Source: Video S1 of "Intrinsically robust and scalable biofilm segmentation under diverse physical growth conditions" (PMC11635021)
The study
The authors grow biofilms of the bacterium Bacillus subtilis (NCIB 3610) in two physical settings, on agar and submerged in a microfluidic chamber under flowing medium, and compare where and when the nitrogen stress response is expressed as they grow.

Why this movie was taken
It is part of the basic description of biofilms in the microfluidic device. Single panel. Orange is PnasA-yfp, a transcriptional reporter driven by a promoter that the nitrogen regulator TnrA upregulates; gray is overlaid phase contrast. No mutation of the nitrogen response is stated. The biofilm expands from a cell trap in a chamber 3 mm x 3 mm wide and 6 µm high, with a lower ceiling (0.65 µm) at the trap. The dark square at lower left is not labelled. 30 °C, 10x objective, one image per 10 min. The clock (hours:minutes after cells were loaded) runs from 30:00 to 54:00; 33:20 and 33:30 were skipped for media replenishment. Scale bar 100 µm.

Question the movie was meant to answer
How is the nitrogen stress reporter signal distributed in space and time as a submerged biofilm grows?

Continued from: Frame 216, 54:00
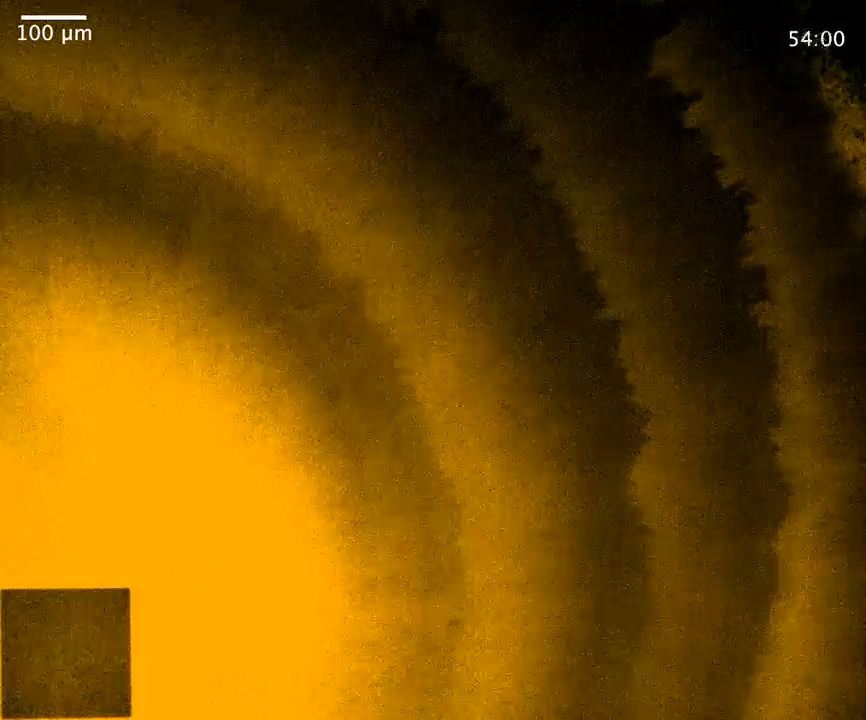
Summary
A *Bacillus subtilis* biofilm grows from a low-ceilinged trap into a chamber supplied by flowing medium. Other work shows that nitrogen shortage frees TnrA to activate *nasA* (PMC4475385); PnasA-yfp reports this, with memory because YFP is probably stable. At 30:00 interior cells already report strongly, saturating the image, while the rim is a weaker network of strands, probably cell chains. By 33:10 a low-signal band begins to separate interior from rim. At the medium change (33:40) the whole sheet jumps outward by 5–19 µm, probably a mechanical stretch or missing time. The front then advances in slow and fast spells. In each slow spell the rim brightens, peaking near 36:50, 42:50 and 48:40–49:00; in each fast spell it dims and its gaps close. New borders appear near 41, 46–47 and 52 h. They drift for a few hours, then stay nearly fixed as the front leaves them behind. By 54:00 the interior is still brightest, although the unsaturated trap has lost about a quarter of its signal.

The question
The reporter signal is highest around the trap and generally falls outward, but in concentric alternating rings rather than a smooth gradient. The bright rings are made one after another at the margin, about six hours apart, and then persist in place. The movie shows this clearly: 30:00 shows bright interior and weaker rim, 33:40 the first low band, 42:20 and 47:30 the second and third, and 54:00 three older borders plus the newest. Rim strands brighten by about half or more in the second and third pulses while packing changes little, and a companion movie shows no rings in cell packing and almost none in a second reporter. The rings therefore most likely record pulses of nitrogen stress expression at the edge. Saturation still hides the interior, and lasting YFP blurs when each pulse ends.

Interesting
1. New borders are smooth (second at 42:20, third at 47:30) but later jagged (47:30, 54:00). Growing chain bundles may push unevenly across them. The roughening is clear, its cause a guess. Tracking sparsely labelled cells in normal and chain-deficient strains would test it.

2. The front slows while its rim brightens (36–37, 42–43 and 48–49 h), then speeds up as the rim dims. Growth and nitrogen limitation might alternate through competition between edge and interior, as modelled for other *B. subtilis* biofilms (PMC7101430). During the same slow spells the trap dims by 10–15% and partly recovers, too fast for YFP dilution; cell thickness or focus may be responsible. I am fairly sure of the association, not of the mechanism. Supplying extra glutamine, or using a destabilised YFP with a constitutive reporter, should show whether the pulses weaken.

3. The outer rings are brighter near trap level than farther round the arc (47:30, 54:00). Flow might supply nitrogen unevenly, though uneven illumination or thickness is possible. I have low confidence. Reversing the flow and correcting for illumination would test it.

